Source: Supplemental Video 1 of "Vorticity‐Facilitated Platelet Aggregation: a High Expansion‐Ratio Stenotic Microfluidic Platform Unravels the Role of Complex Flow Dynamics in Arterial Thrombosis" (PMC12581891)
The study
The authors perfuse human whole blood from healthy donors through vWF-coated PDMS microchannels with a narrowed segment (stenosis), and vary the angle of the expansion behind it (β = 30° to 150°) to test how swirling flow affects platelet aggregation.

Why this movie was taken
It is a control that views a long stretch of the channel, including the inlet side and the stenosis, rather than only the expansion zone. Geometry β = 150°, contraction angle 30°, input shear rate 2,000 s⁻¹, nominal perfusion 300 s. Label-free DIC, 10× objective; grey levels are not a fluorescent marker. Design width is 200 µm for the main channel and 40 µm at the constriction. Single panel; the first and last frames show different parts of the channel. The printed clock runs from 00:00 to 05:28 (apparently min:s). A scale bar is drawn without a value. Flow direction is not labelled; the geometry suggests right to left.

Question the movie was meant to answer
Where along the channel, if anywhere, do platelet aggregates appear during perfusion, and do any move from one region to another?

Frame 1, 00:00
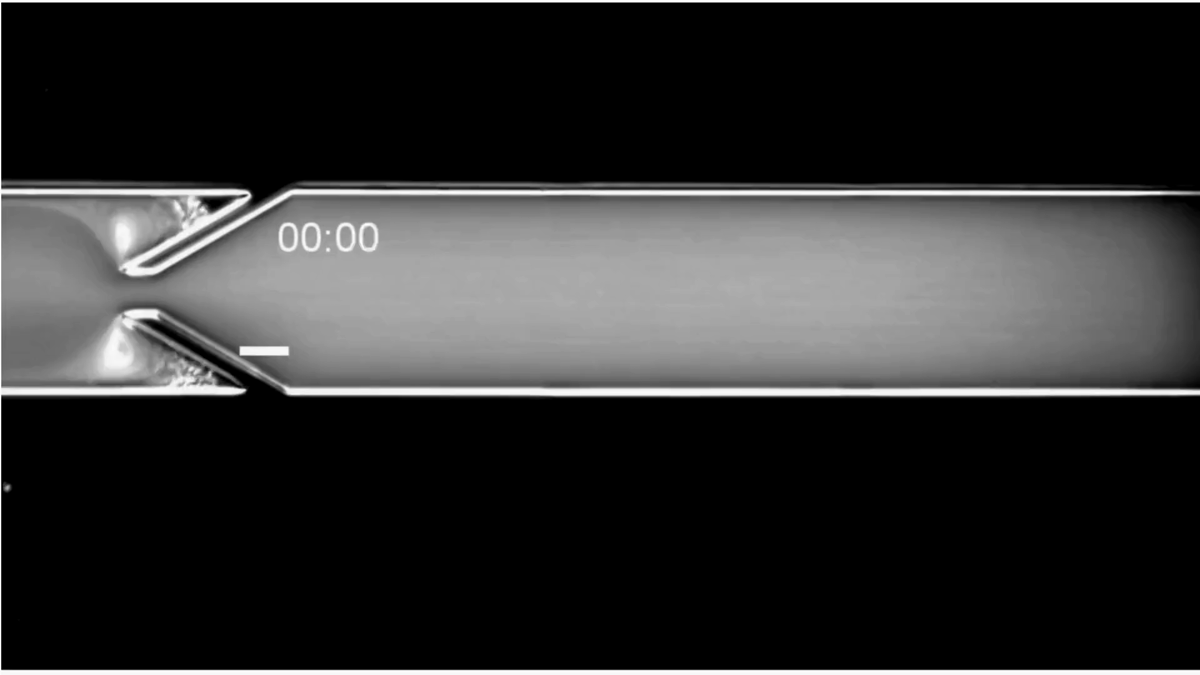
Human whole blood is flowing through a vWF-coated channel, where red cells fill most of the stream and platelets are too small and sparse to pick out singly at this magnification. From other work, platelets at high shear are caught by GPIb binding to stretched vWF, then held to each other through activated αIIbβ3. The 40 µm throat raises the shear well above the 2,000 s⁻¹ input, and the sudden expansion behind it separates the flow. Cells and soluble agonists can then linger in the two pockets undercut by the 150° walls. The movie asks whether aggregates form upstream, in the throat or in these pockets, and whether any travel between them.

Perfusion already seems established: faintly streaked blood fills the inlet side, and a slightly darker stream spreads out of the throat. A bright patch sits beside each throat lip, probably blood circling there rather than passing. The cell-free PDMS is black while blood is grey, so brightness more likely marks cells than their absence, though it is no measure of cell number. The straight inlet walls and the converging walls carry no visible aggregate. Deep in both pockets, however, granular material is already present. It could be early platelet aggregates or trapped, slow-moving blood cells; a single unlabelled frame cannot separate these, and clock zero may not be first blood contact.

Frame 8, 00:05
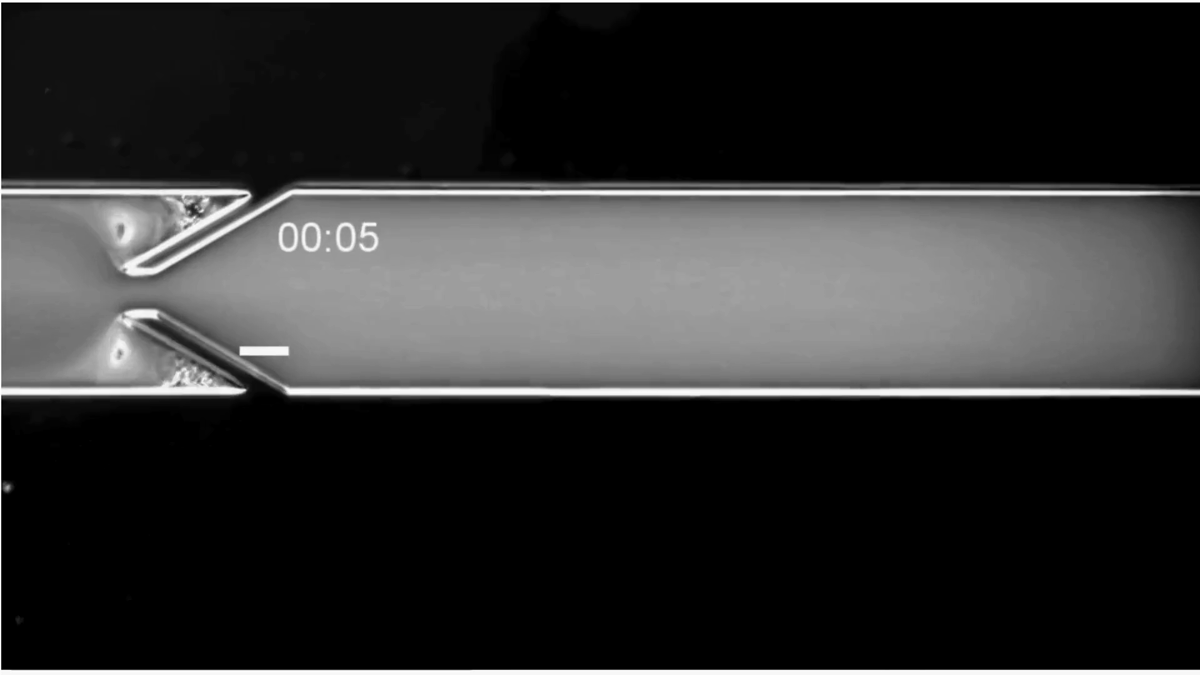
The two pockets behind the throat are holding on to material while blood streams past. The granular deposits stay in the same deep corners throughout these 5 s, although at this shear rate blood should cross the field in well under a second. That favours retained cells over passing ones. Their grain keeps rearranging without clearly spreading, so they are probably loose: weakly bound platelets, red cells trapped in near-stagnant blood, or both. Growth cannot be claimed yet.

Beside each throat lip, the bright patch gains a dark centre that comes and goes, most strongly at about 1 s, and largely in step on both sides. This supports the recirculation reading, with a vortex core whose red-cell content probably fluctuates with a shared change in flow, such as pump pulsation. It is not an attached aggregate. The inlet walls, contraction and throat remain clear, and nothing visibly travels from them into the pockets.

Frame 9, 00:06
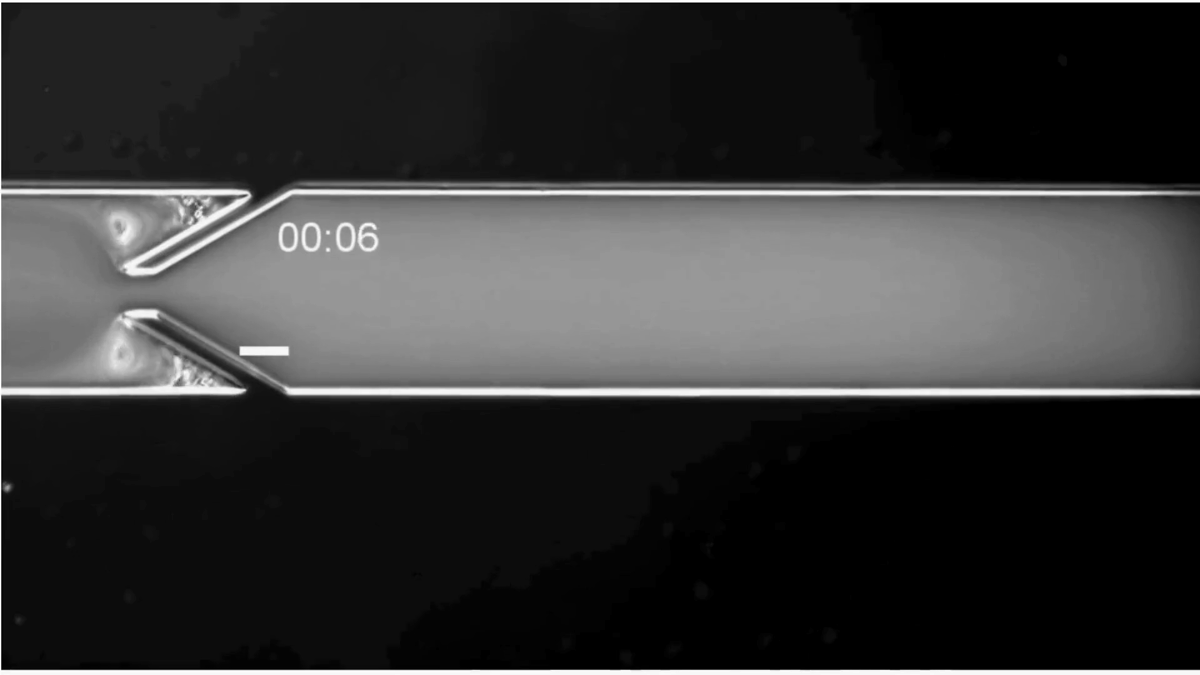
The system is essentially unchanged over this second: blood keeps streaming through the throat, and the two pockets still hold their granular material in the same deep corners. The grain is somewhat coarser and less crowded, most clearly in one pocket, but it has swapped texture like this before. Loosely held cells shifting in slow blood would explain it, so it shows neither aggregate growth nor embolization.

Beside both throat lips, the dark vortex cores fade to faint rings, and weak curved bands now surround them. Closed, curved bands are what recirculating blood would produce, with cells circling while the core's red-cell content fluctuates. A fixed platelet clump would be unlikely to fade on both sides at once.

The inlet blood looks smoother, but this is probably video compression rather than fewer cells. The inlet walls, contraction and throat still carry no visible aggregate, and nothing is seen moving between regions.

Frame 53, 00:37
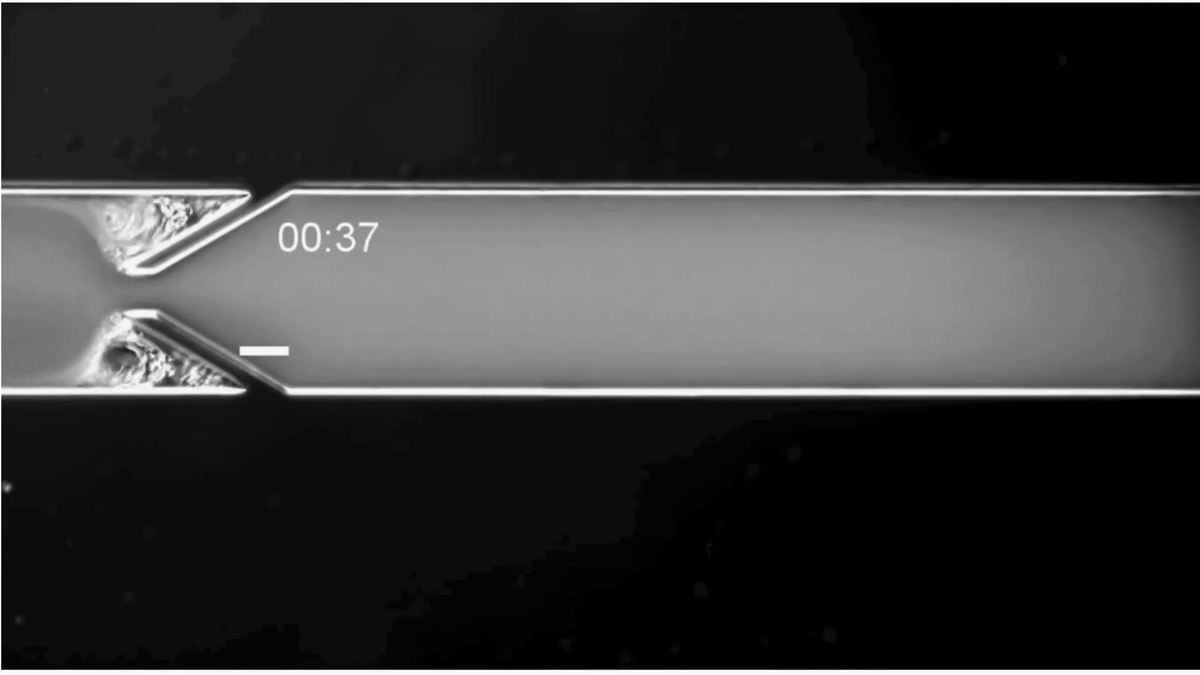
Platelet aggregation now probably begins in earnest, confined to the expansion pockets and faster in one than the other. In the leading pocket (the one beside the scale bar), the vortex core darkens within 10 s. A coarse, bright rim then appears from the throat lip to the side wall by about 21 s, and persists while the interior keeps swirling and changing. That persistence suggests attached material along the jet's edge. The opposite pocket lags: its curved bands strengthen, but its dark core is transient, and only fine grains gather near its lip by 37 s.

Platelets primed by high throat shear are probably captured on vWF near the lip, then linked through αIIbβ3, while the vortex returns cells and retains ADP and thromboxane. Trapped red cells may add to the texture.

The one-sided darkening weakens my earlier idea that shared pulsation drives both cores. The inlet, contraction and throat remain clear, with no visible aggregate arriving from upstream, so local assembly is favoured.

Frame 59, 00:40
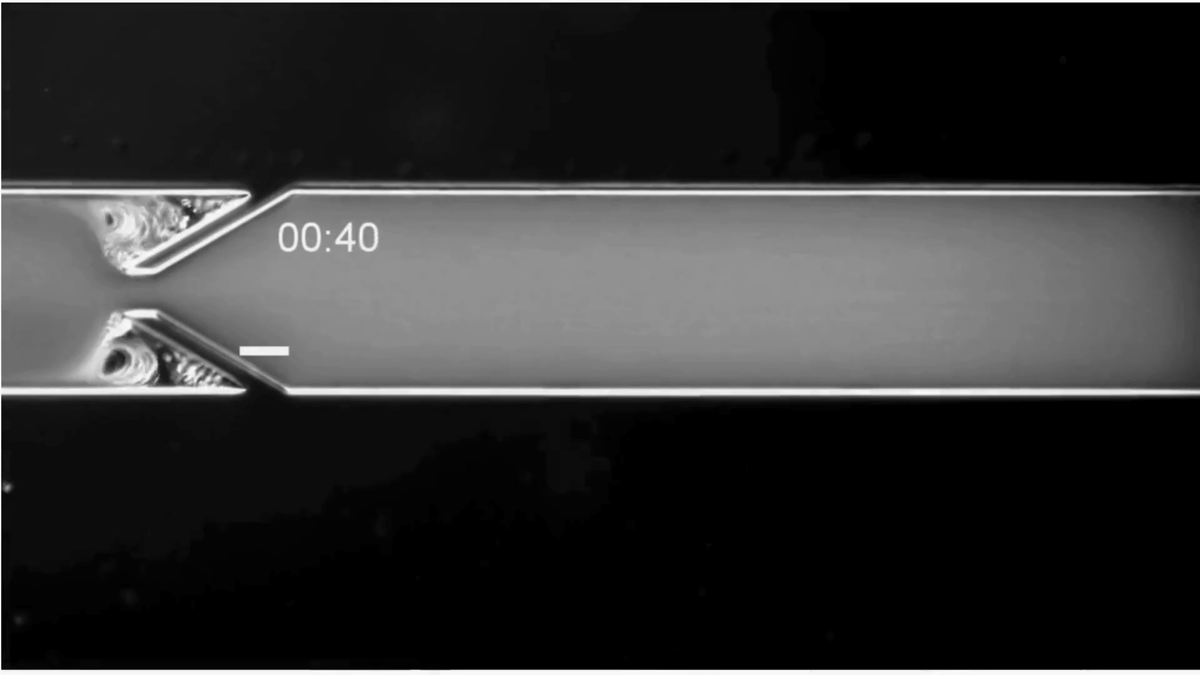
The leading pocket loses most of its rim within about a second, leaving its vortex open again. At 37 s coarse material still bordered the jet from throat lip to side wall. It then breaks up, the pocket interior darkens, and from about 38.5 s smooth, nested bands circle a steady dark core. The rim was therefore only weakly held, so my earlier reading of it as attached was too strong. Loosely linked platelets, perhaps still bridged mainly by reversible GPIb–vWF bonds, could have been stripped off by the jet and swept downstream, but no departing fragment is resolved. Dispersal of trapped red cells would look similar.

A small bright clump stays on that pocket's throat lip throughout, making it the better candidate for anchored platelets. Granules also remain in the deep corner, beyond the main vortex. The opposite pocket keeps its fine lip grains while its core darkens only briefly. The inlet, contraction and throat stay clear, with no upstream supply visible.

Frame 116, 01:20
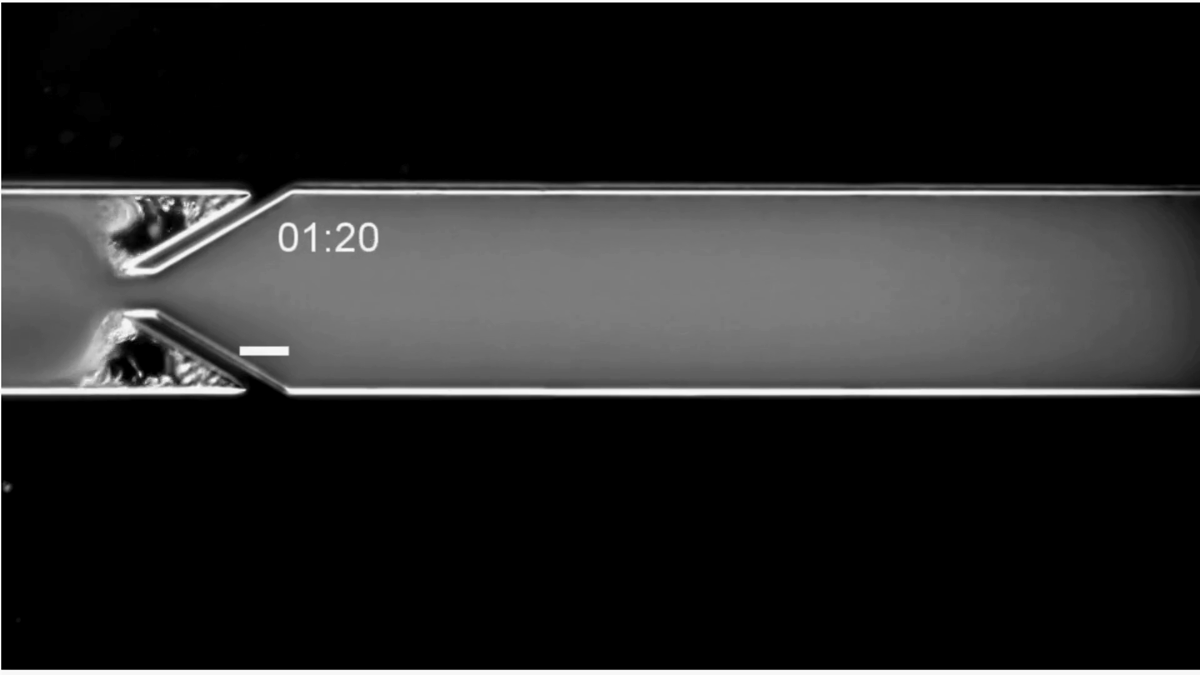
Aggregates are probably now building along the jet edge of the leading pocket and starting to screen it from the main stream. For most of this interval, blood keeps circling in both pockets, with nested bands around cores that darken and fade. The leading pocket's lip clump persists and thickens, consistent with platelets anchored on vWF and recruiting others through αIIbβ3. By 01:14 that pocket's vortex is breaking up, and by 01:20 coarse material runs from its lip to the side wall around a black, bandless interior. The opposite pocket follows: its lip grains persist and its interior blackens, but a pale swirl remains at its outer edge.

These interiors approach the black of the cell-free PDMS, so darkness here most likely means plasma with few cells, though dense packing could also darken them. The previous rim dispersed within seconds, so this one may too.

The inlet, contraction and throat remain clear, with no aggregate seen arriving from upstream, so the evidence still favours local assembly.

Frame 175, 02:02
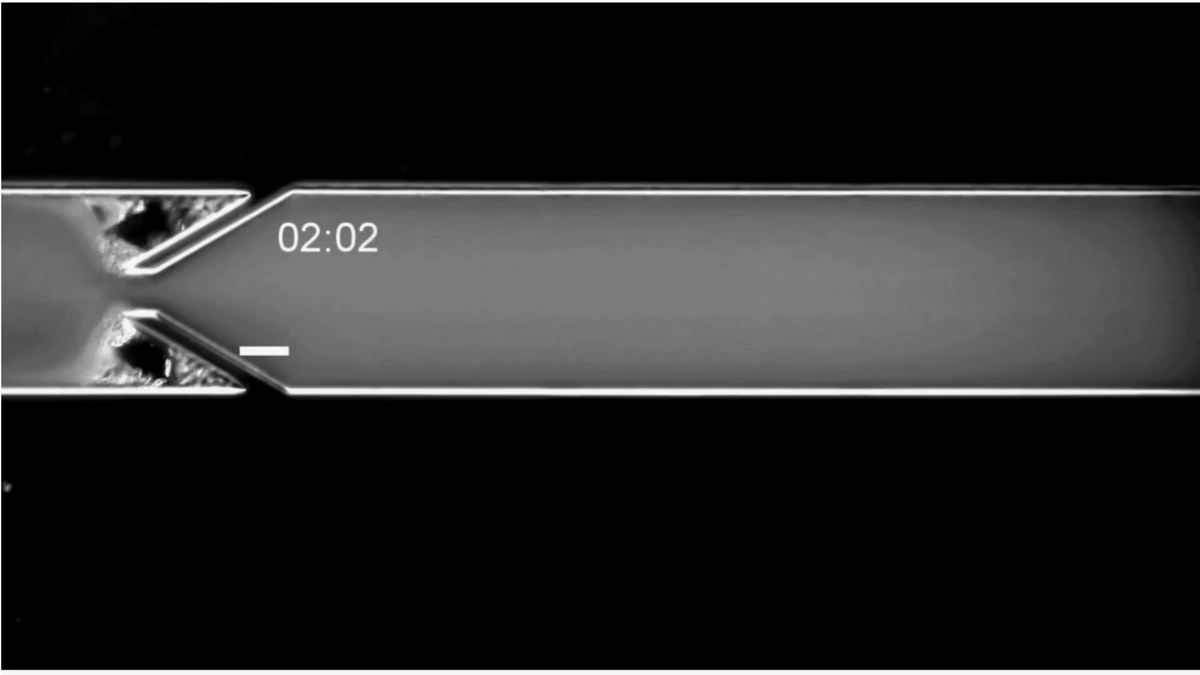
Platelets are probably consolidating at both throat lips, while the rest of each pocket keeps reorganizing. The leading pocket's rim does not hold: swirling bands return by 01:27 and the interior blackens again by 01:34, so the screening I suggested at 01:20 was temporary. Its lip clump survives every such change but hardly thickens, staying about 16 µm deep. The opposite pocket catches up, with a granular clump that becomes distinct on its lip by 01:41 and is about as deep by 02:02.

In both pockets the circling blood now sits mostly beyond the clump, near the side wall, with a compact vortex in the leading pocket at 01:55. The clumps may be deflecting the jet's edge and displacing the vortex, though vortex unsteadiness could do the same. Black gaps separate this outer zone from the granular deep corners, probably cell-poor plasma. A bright elongated body in the leading pocket's gap could be a loose aggregate, but its origin is unseen.

The contraction and throat remain clear. On the straight inlet wall of the opposite pocket's side, a fine bright speck a few micrometres deep has stayed fixed since about 01:40, possibly a few adherent platelets. No transfer from upstream is visible.

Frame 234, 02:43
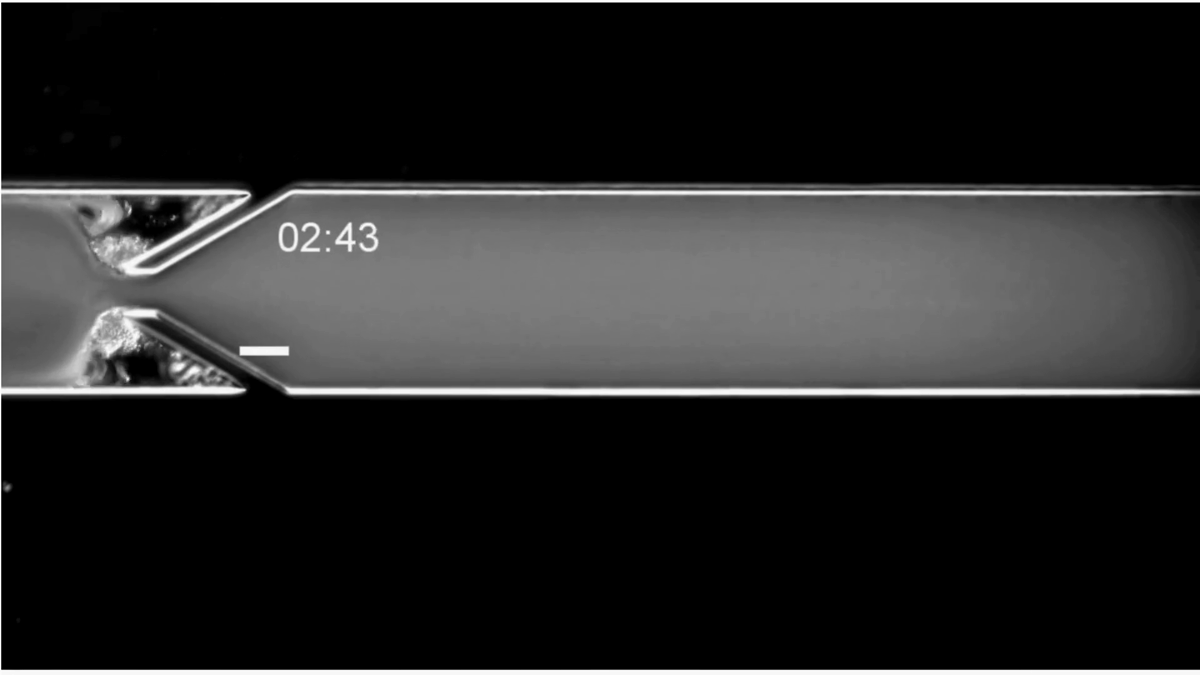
Platelet aggregates at both throat lips are now growing together, and I think these are the lasting thrombi. The leading pocket's lip clump is unchanged until about 02:16, then deepens from about 16 to 27 µm by 02:43 as it becomes compact, rounded and sharp-edged. The opposite clump grows more gradually, from about 15 to 25 µm, and is a distinct granular mound of nearly equal reach. Both keep their place on the lip while the blood around them rearranges, as expected if αIIbβ3 bridges now reinforce the vWF anchorage. In other stenosis models, platelets likewise gather where flow decelerates just past the throat (PMC3806794).

Beyond the clumps nothing lasts. Coarse elongated grains crowd the leading pocket's gap at 02:09 and have largely cleared by 02:16, so the elongated body I called a possible loose aggregate was more likely part of a passing cell cluster. Swirls come and go between each clump and the side wall, while the deep-corner granules persist.

The contraction and throat stay clear and the inlet wall carries no more than fine specks, so growth stays on the downstream lips, with no visible transfer from upstream.

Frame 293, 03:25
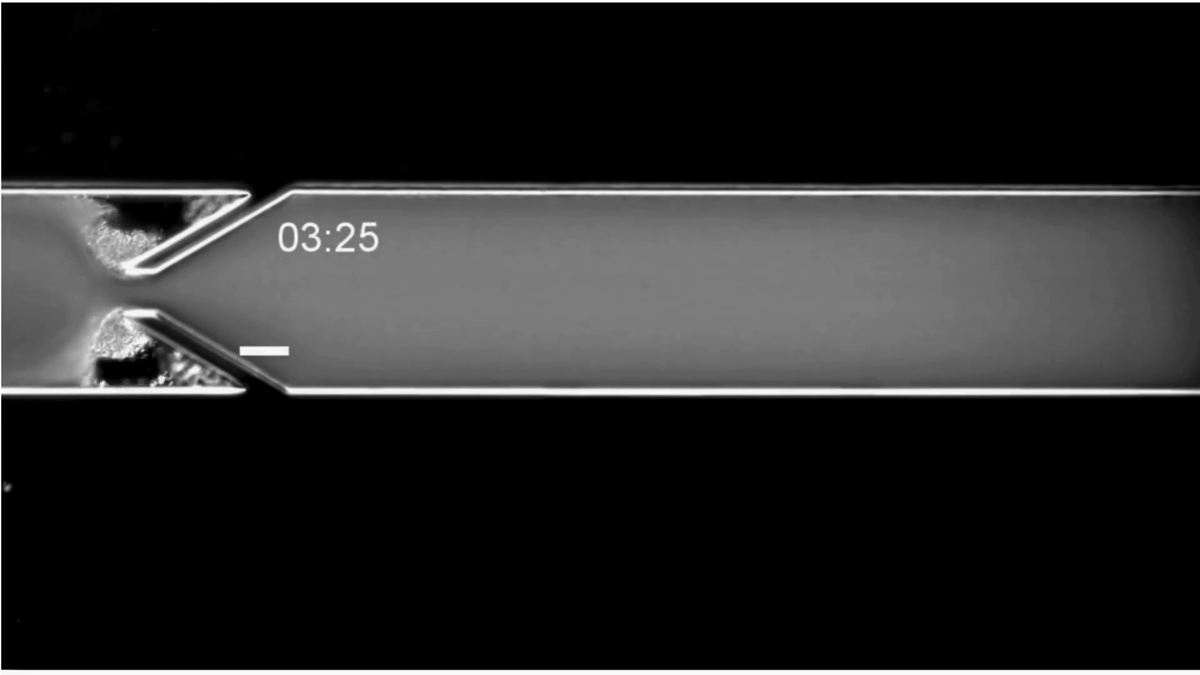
Platelets keep adding to both lip aggregates at a similar, slow pace, and neither pocket leads clearly. Each mound reaches about 5 µm further over these 42 s, the leading one from about 27 to 32 µm and the opposite one from about 25 to 30 µm. The opposite mound gains most between about 02:58 and 03:16, while it also spreads along the jet edge toward the side wall. A bulky pale extension at 03:11 has thinned by 03:17, but the granular mound underneath remains. Platelets are probably adding to a stable αIIbβ3-linked base, while newer, weaker attachments are lost or rearranged.

Circling bands persist in the opposite pocket until about 03:03, then give way to a black interior; the leading pocket also ends with a black gap behind its clump and a pale strip along the jet edge. The aggregates may be limiting red-cell entry and leaving mostly plasma, but similar blackouts have reversed before. Bright grains near the leading pocket's side wall come and go, so they are not lasting thrombus.

The contraction and throat stay clear and open. Only fine fixed specks mark the inlet wall, with no transfer from upstream visible.

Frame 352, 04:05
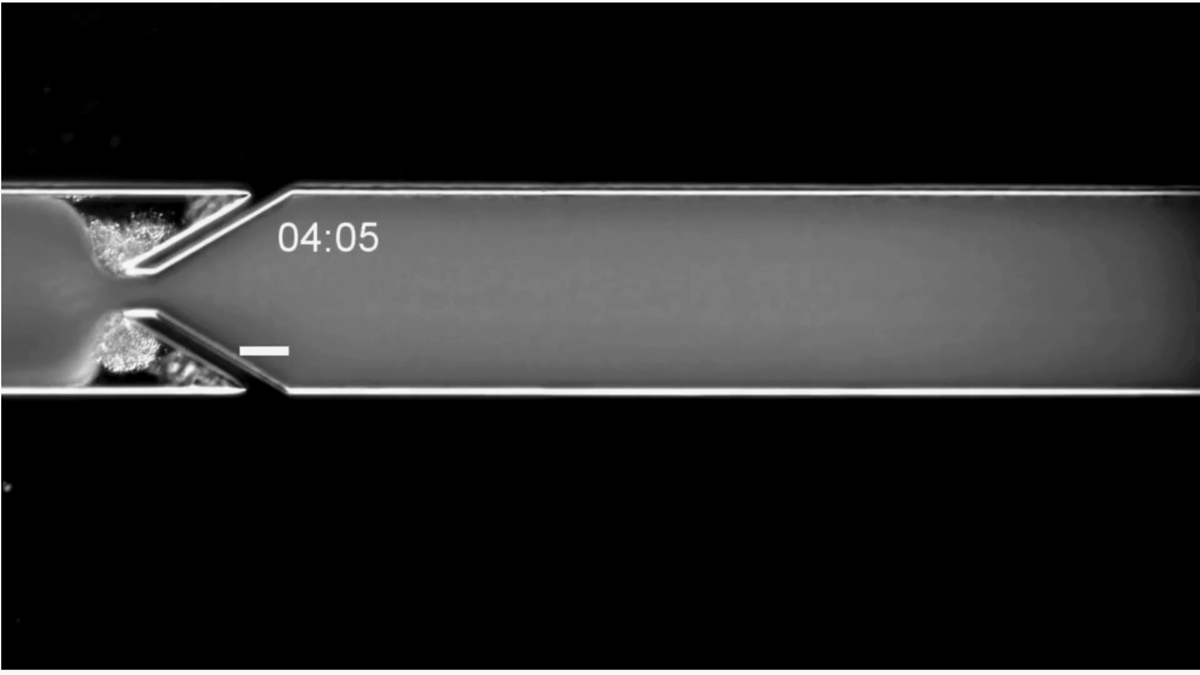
Platelet aggregates at both throat lips are now thickening into the sheltered pockets, away from the fast jet. The leading clump grows fastest: it deepens from about 32 to 40 µm by 03:34, reaches about 47 µm by 03:53 as it rounds up toward the side wall, then holds. The opposite mound stays near 30 µm until about 03:53, then extends to about 38 µm by 04:05 with a ragged, grainy inner face. Platelets probably settle more easily on this lee side, where drag is low and ADP and thromboxane can linger.

Circling blood has nearly gone from the black gaps behind the clumps, apart from a brief grey swirl at the opposite pocket's jet edge around 03:48. A patch of grey material near the leading pocket's side wall at 03:30 soon clears, and most of both gaps stays black, strengthening the idea that the aggregates keep red cells out and leave mostly plasma. The blood's edge now runs smoothly past each clump to the side wall, although its pale fringe in the opposite pocket came and went.

Deep-corner granules persist. The contraction and throat remain clear. Fixed specks have become more numerous along the inlet wall on the opposite pocket's side, probably small platelet deposits, but none is seen moving to the throat.

